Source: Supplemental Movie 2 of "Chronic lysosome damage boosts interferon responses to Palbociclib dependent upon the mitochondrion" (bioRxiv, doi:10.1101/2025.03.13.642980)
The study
The authors treat human lung and breast cancer cell lines for hours to days with Palbociclib, a CDK4/6-inhibiting cancer drug that accumulates in lysosomes, and study the state of the lysosomes and of other parts of the cell.

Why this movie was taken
It is the live-imaging part of a comparison of lysosome and mitochondrion positions. The cells are A549 human lung adenocarcinoma cells lacking ATG5, a gene needed for autophagy, and were given 10 µM Palbociclib for 6 h before filming. Green is YFP-galectin 8, a protein recruited to the sugar-bearing membrane proteins of damaged lysosomes. Red (orange in the frames) is MitoTracker Red, which labels mitochondria and was added 30 min before imaging. Single panel, super-resolution radial fluctuation (SRRF) time-lapse; 31 frames over 10 min by the printed clock, so about 20 s apart. Scale bar 2 µm.

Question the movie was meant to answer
Where are the YFP-galectin 8 structures relative to the mitochondria, and does this change over ten minutes?

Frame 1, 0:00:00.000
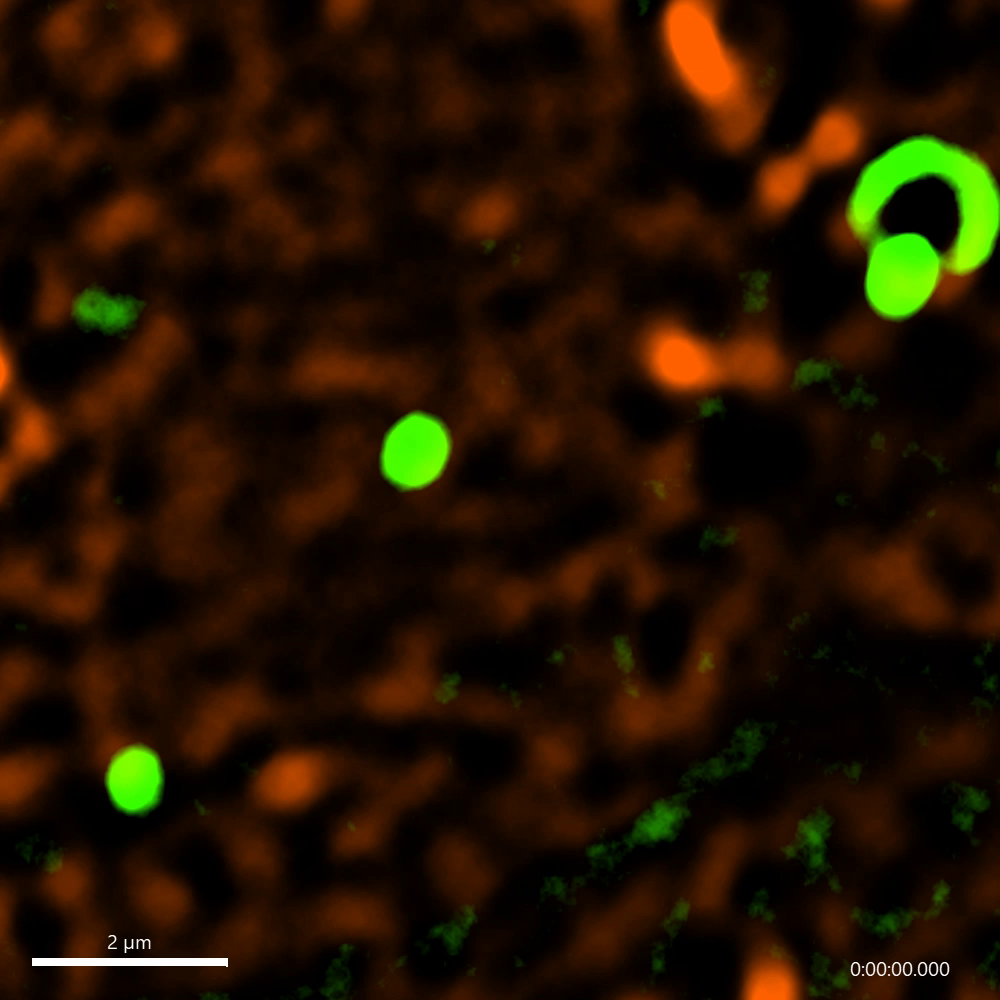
Lysosomes are acidic, membrane-bound compartments whose inner surface carries a dense coat of sugars, normally hidden from the cytosol. Palbociclib is a weak base that becomes protonated and trapped inside them, and this loading can strain their membranes. When a membrane breaks, cytosolic galectin 8 reaches the exposed sugars and, in other work, helps recruit autophagy receptors. Without ATG5 these cells cannot lipidate LC3 normally, so clearance of damaged lysosomes by autophagy should be impaired. The movie asks whether such lysosomes stay near mitochondria, which they can touch at contact sites.

After six hours of drug, several compartments already carry concentrated galectin 8. One is an open ring about 1.5 µm across with a dark interior, as expected for a swollen lysosome coated at its membrane; a compact body of about 0.7 µm sits at its gap. Two more compact bodies lie alone, and fainter patches are probably cytosolic or weakly bound galectin 8.

The mitochondria form a dim mesh with a few strongly labelled short rods and beads, perhaps differing in dye uptake or membrane potential, though SRRF intensities are not a linear measure. Mitochondrial signal borders the ring and its partner, surrounds the central body loosely, and lies slightly apart from the lower one. One frame cannot distinguish attachment from crowding.

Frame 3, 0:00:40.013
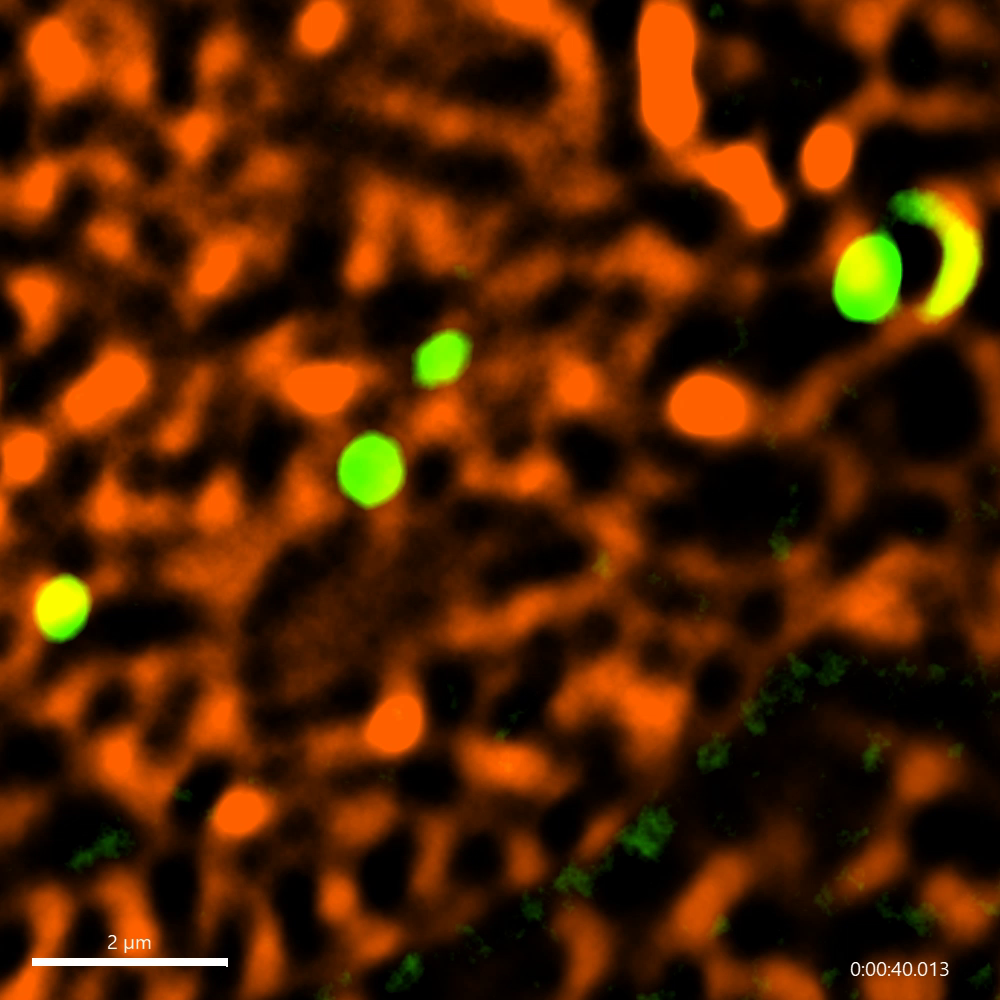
The damaged lysosomes move very unevenly within a shifting mitochondrial mesh. The ring and its compact partner stay together while the partner swings from below the lumen to beside it, suggesting tethering or confinement. The ring's galectin 8 coat shrinks to a crescent, more likely because the lysosome tilts or leaves focus than because its membrane is repaired. Mitochondrial signal now overlaps the crescent, and a thin mitochondrial strand reaches its base.

The central body drifts about 0.5 µm. The lower body has left its place, and a similar one now sits against mitochondrial signal; if it is the same, it covered nearly 2 µm in the first 20 s, then slowed, as expected for motor transport followed by a pause. A further compact body, preceded by a fainter patch over 1 µm away, probably moved into focus, though new recruitment is possible.

MitoTracker signal rises field-wide, probably from focus or SRRF scaling, so greater overlap alone does not show new contact.

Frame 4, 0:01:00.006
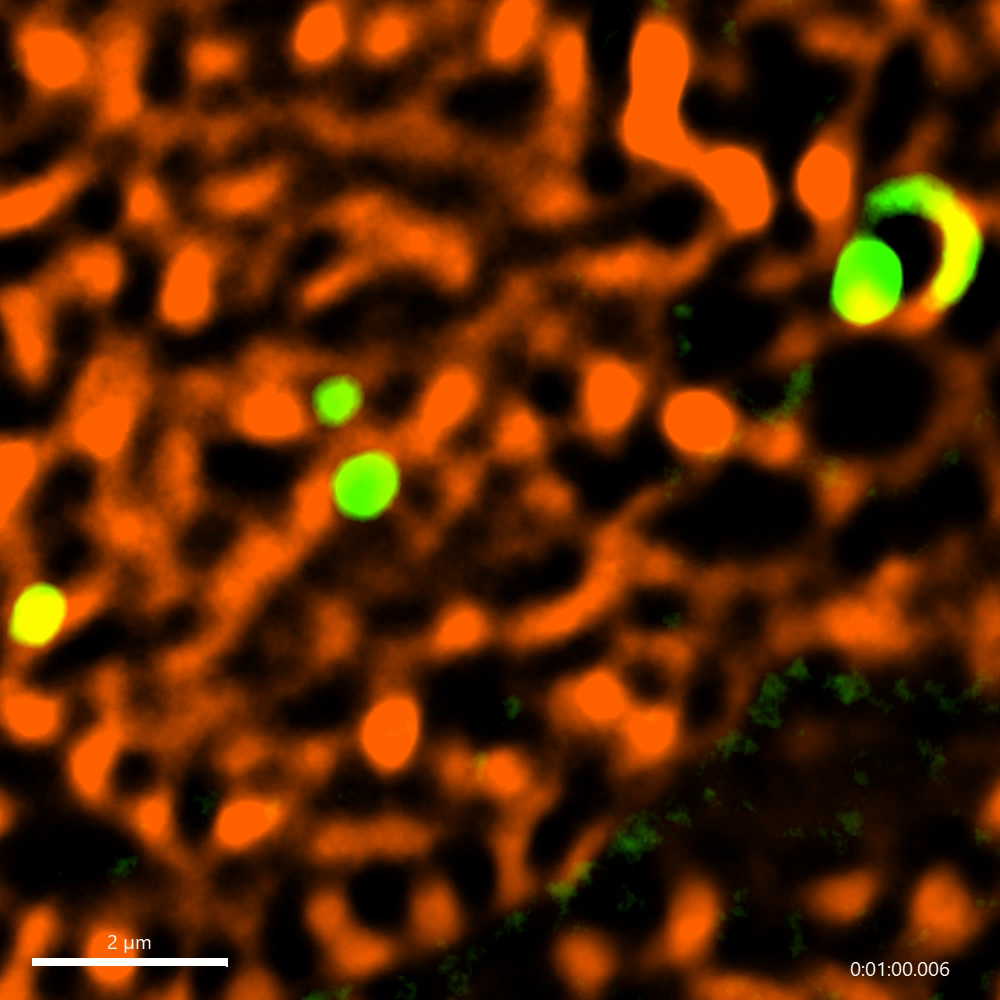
The damaged lysosomes are moving partly with, and partly past, their mitochondrial neighbours. The small compact body travels about 1.1 µm in 20 s (roughly 55 nm/s), while the strongly labelled mitochondrion ahead of it, if it is the same one, shifts about half as far in a similar direction. The lysosome therefore nearly catches up, and the two end almost edge to edge. The whole field, including the ring's mitochondrial neighbours, shifts only about 0.15-0.2 µm, so drift explains little of this step; motor transport is likelier, although a passive pull by the mitochondrion is not excluded.

The larger central body moves less than 0.2 µm as a mitochondrial strand comes to lie along its flank, so proximity can also arise by the mitochondrion rearranging. The body at the far side shifts about 0.25 µm and now overlaps mitochondrial signal throughout, though vertical stacking could produce this.

The ring's galectin 8 coat again arches over the lumen, supporting tilt or focus rather than repair as the reason it shrank. Its partner remains at the gap, and mitochondrial overlap persists on the outer side, favouring a lasting association.

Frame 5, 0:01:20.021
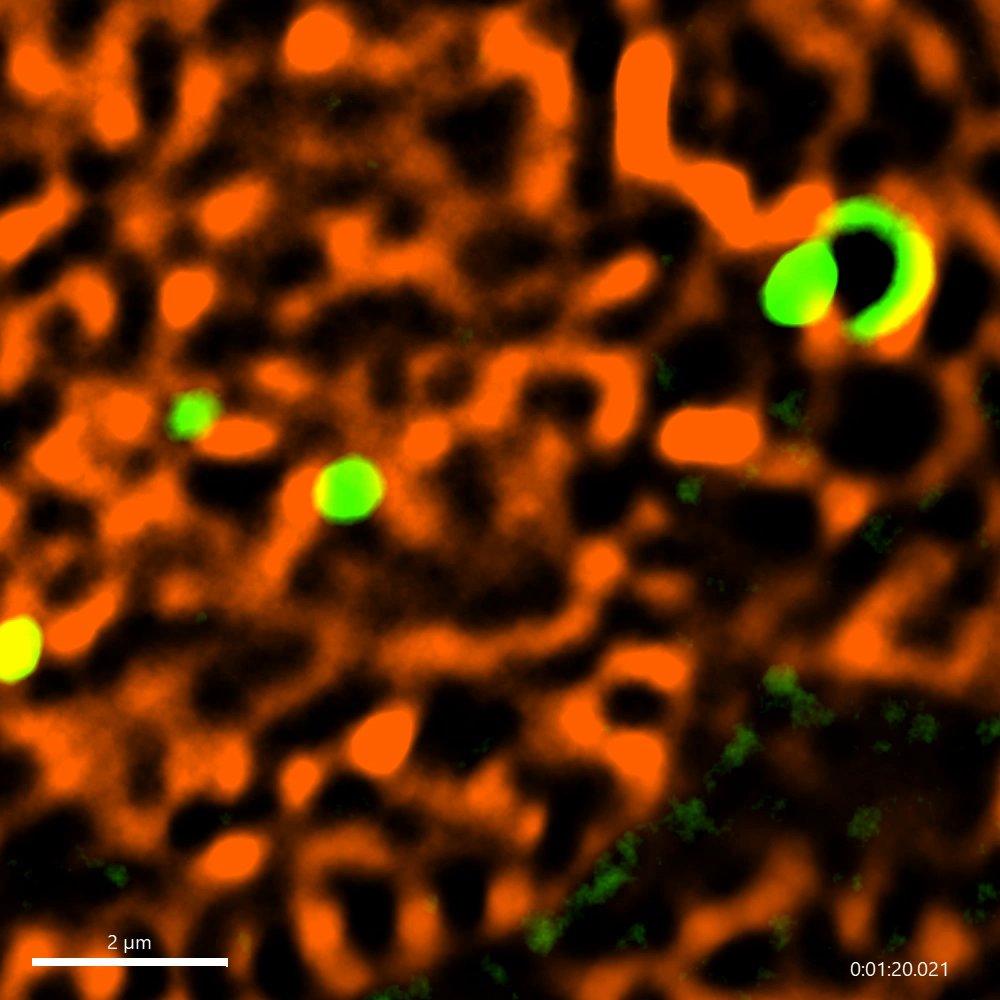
The swollen lysosome and its compact partner now jump together, good evidence that the two are joined or held together. The ring shifts about 0.5 µm and the partner about 0.7 µm toward the central body, while the large unlabelled space below moves only about 0.25 µm, in a different direction, so general drift is an inadequate explanation. Mitochondrial signal still overlaps the ring's outer arc, as expected for attachment, but a single mitochondrion cannot be followed there. The one neighbour that can be followed, a strongly labelled bead, moves only about 0.3 µm, close to the drift, so the pair moves up to it rather than with it. The bead now joins the neighbouring chain and touches the ring's shoulder; this could be fusion, end-to-end contact or overlap in depth.

The small lysosome travels another 1.5 µm (about 75 nm/s), probably on motors. If the nearest mitochondrion is the same one, the lysosome has overtaken it and remains edge to edge on its other side, which argues against passive pull by that mitochondrion. The central body stays beside its mitochondrial strand, and the far-side body, reaching the edge of view, is still overlapped by mitochondrial signal.

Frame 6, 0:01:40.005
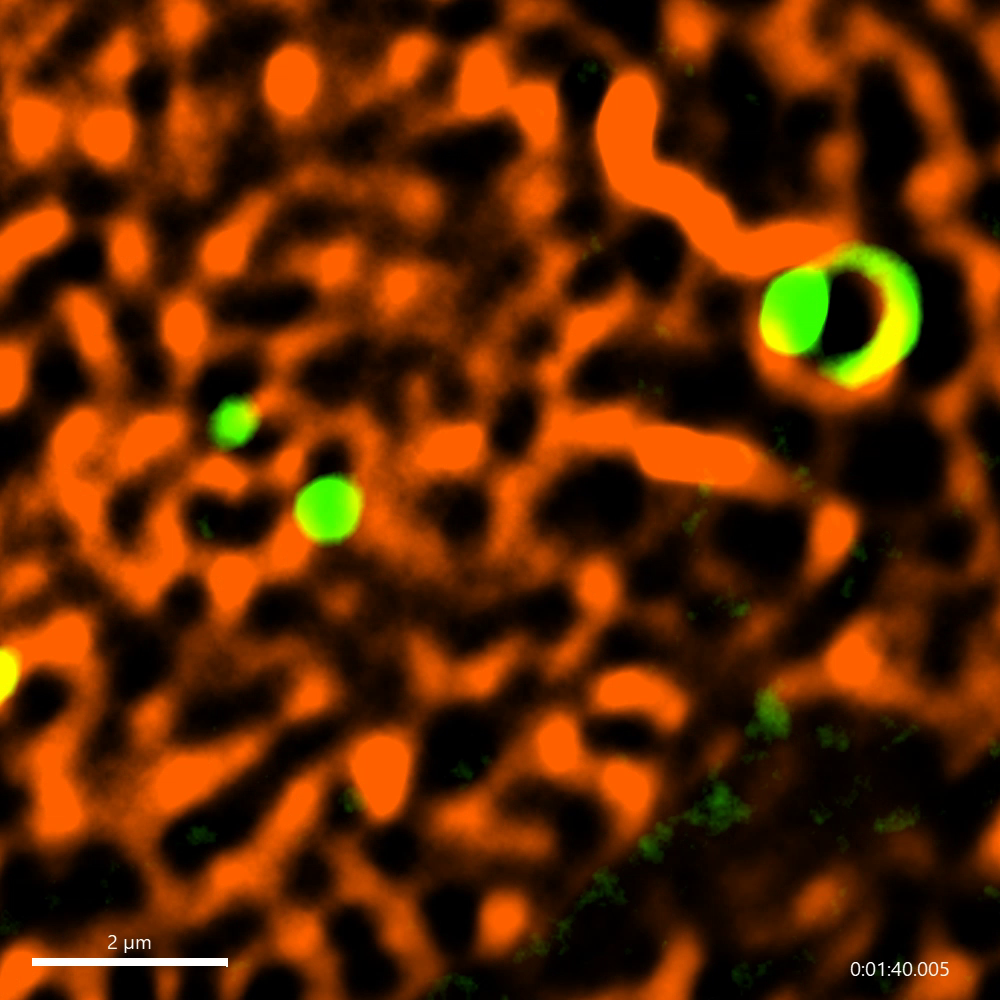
The mitochondrial network now cups the damaged pair more fully. The bead that had joined the chain forms a smooth, continuous tubule pressed against the compact partner and the ring's shoulder, which makes chance overlap less likely, though fusion remains unproven. A dimmer mitochondrial strand curves beneath both lysosomes, so they are bordered on several sides.

The ring moves about 0.45 µm and its partner about 0.3 µm, but the unlabelled space below moves about 0.4 µm in a similar direction and the whole field about 0.3 µm. Drift could therefore explain most of this step, which adds little to the earlier case for attachment. Mitochondrial overlap shifts from the ring's outer edge toward its inner edge, probably because a mitochondrion lies above or below it, or because the channels were captured slightly apart.

The small lysosome turns back, moving about 0.4 µm (20 nm/s) against its earlier course and across the drift. Lysosomes move both ways on microtubules in other cells (PMC9452499), so this could be a change of motor direction, if it is the same body. It has left its edge-to-edge mitochondrial neighbour and now touches only weaker signal, suggesting that contact was brief. The central body still touches mitochondrial signal.

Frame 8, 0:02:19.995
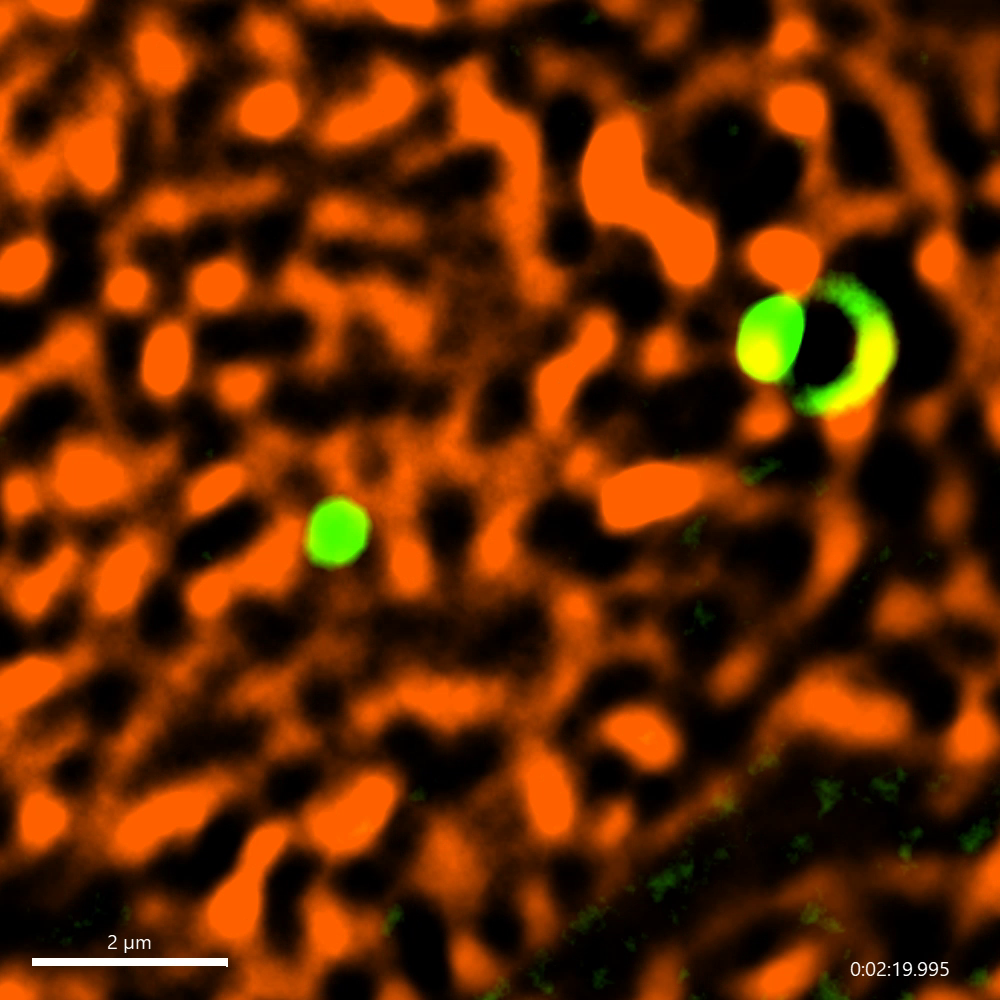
A mitochondrial bead stays against the damaged pair while the rest of its tubule comes away. The break opens within 20 s, close to the lysosomes, and widens to about 0.35 µm. In other cells, lysosome contacts mark sites of mitochondrial fission, so this could be division; but the bead joined only recently, and undoing an end-to-end contact would look the same. The separation weakens the earlier suggestion of fusion.

The ring and partner move together by about 0.4 µm, but the whole field shifts about 0.35 µm in a similar direction, so drift may carry them all. Mitochondrial signal persists on the ring's outer arc and grows over the partner's lower part, while the strand beneath breaks into patches, perhaps partly leaving focus.

The small lysosome turns again and resumes its first course at about 35 nm/s, ending against a mitochondrion at 2:00 with another just above it. It is absent by 2:20, probably because it left the field or focal plane rather than lost galectin 8. The far-side body has also left view, across the edge it was nearing. The central body moves about 0.25 µm and keeps a mitochondrion at its flank.

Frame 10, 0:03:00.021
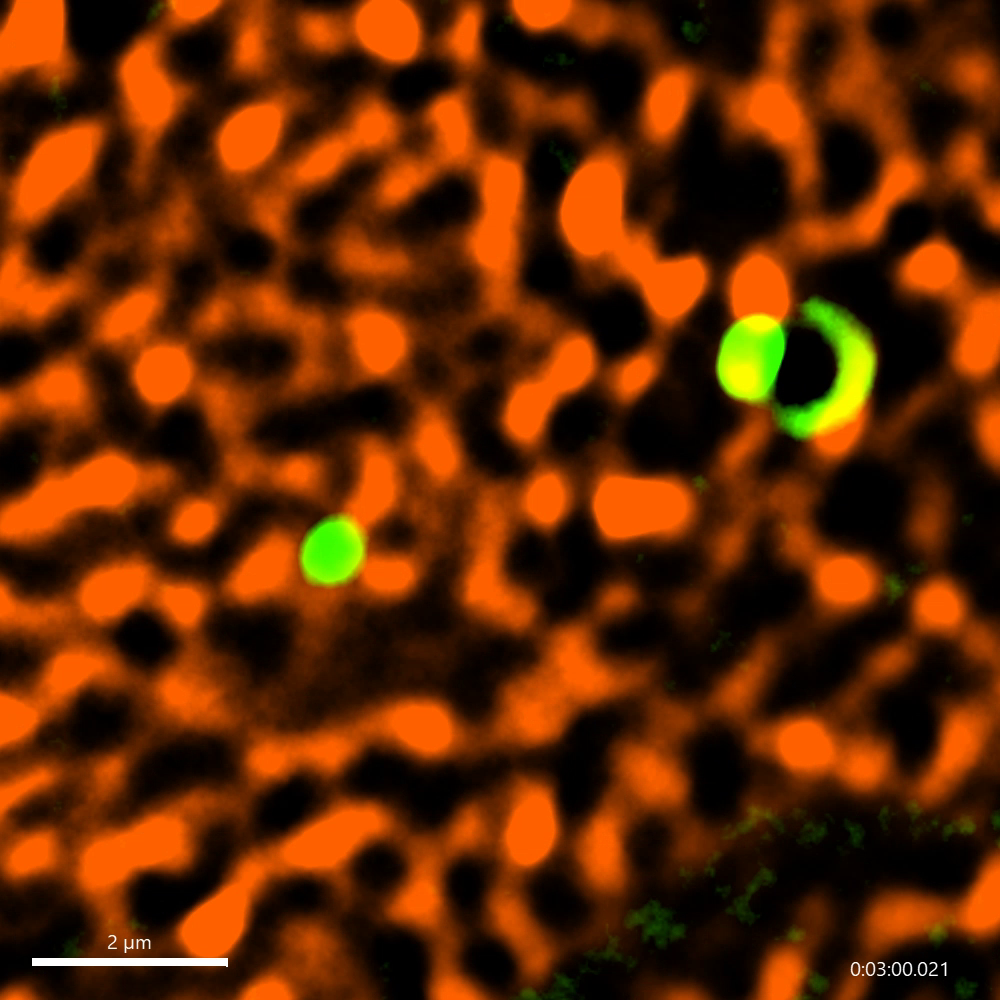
The damaged pair keeps its mitochondrial partners while the whole field shifts. The ring and compact lysosome move about 0.3 µm together, but mitochondria across the entire view move about 0.3 µm the same way, as drift of the cell or the specimen would produce, so shared motion says little about attachment. Relative position is more telling: the mitochondrial bead becomes taller, moves about 0.45 µm, slightly farther than the compact lysosome, and now overlaps its top edge. Mitochondrial signal also persists on the ring's outer arc. This favours a lasting association, though overlap in depth remains possible.

The bead and its former tubule stay apart without separating further. The tubule itself narrows by the end to a thin neck between two lobes, perhaps pearling or early constriction, or its middle leaving focus. The neck is over 1 µm from the galectin 8-coated pair, so direct contact with them cannot explain it; unlabelled lysosomes could still be there.

The central body moves only about 0.2 µm, as mitochondria come to border it on several sides.

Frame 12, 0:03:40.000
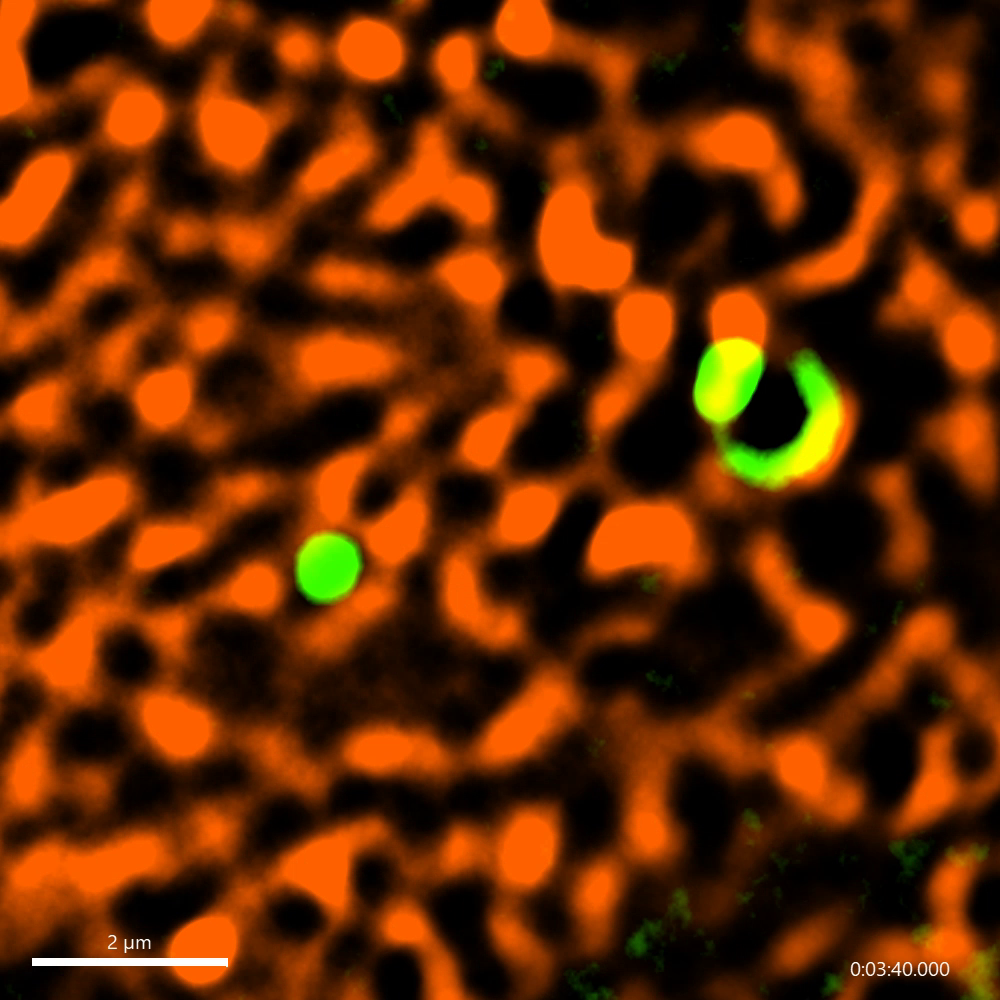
The swollen lysosome pivots around its compact partner without losing it, as expected for two bodies joined at a flexible attachment or held by close packing. The ring moves about 0.6 µm, mostly in the last 20 s, while the partner moves only about 0.35 µm, ending higher on the ring's flank with the coat's gap more open above. Neighbouring mitochondria and unlabelled spaces move about 0.3-0.5 µm the same way, so drift explains much of the travel but not this change in arrangement.

Mitochondrial signal follows the turn: the bead still caps the partner, and a thin rim now traces more of the ring's outer arc. This strengthens the case for lasting association, although depth overlap remains possible. The partner looks more elongated, through tilt or deformation.

The tubule's necked lobes are now almost separate, and the nearer lobe gains a tail toward a mitochondrial patch below, consistent with division followed by new contact, or with a shift in focus. The central body moves only about 0.2 µm while mitochondria rearrange around it.

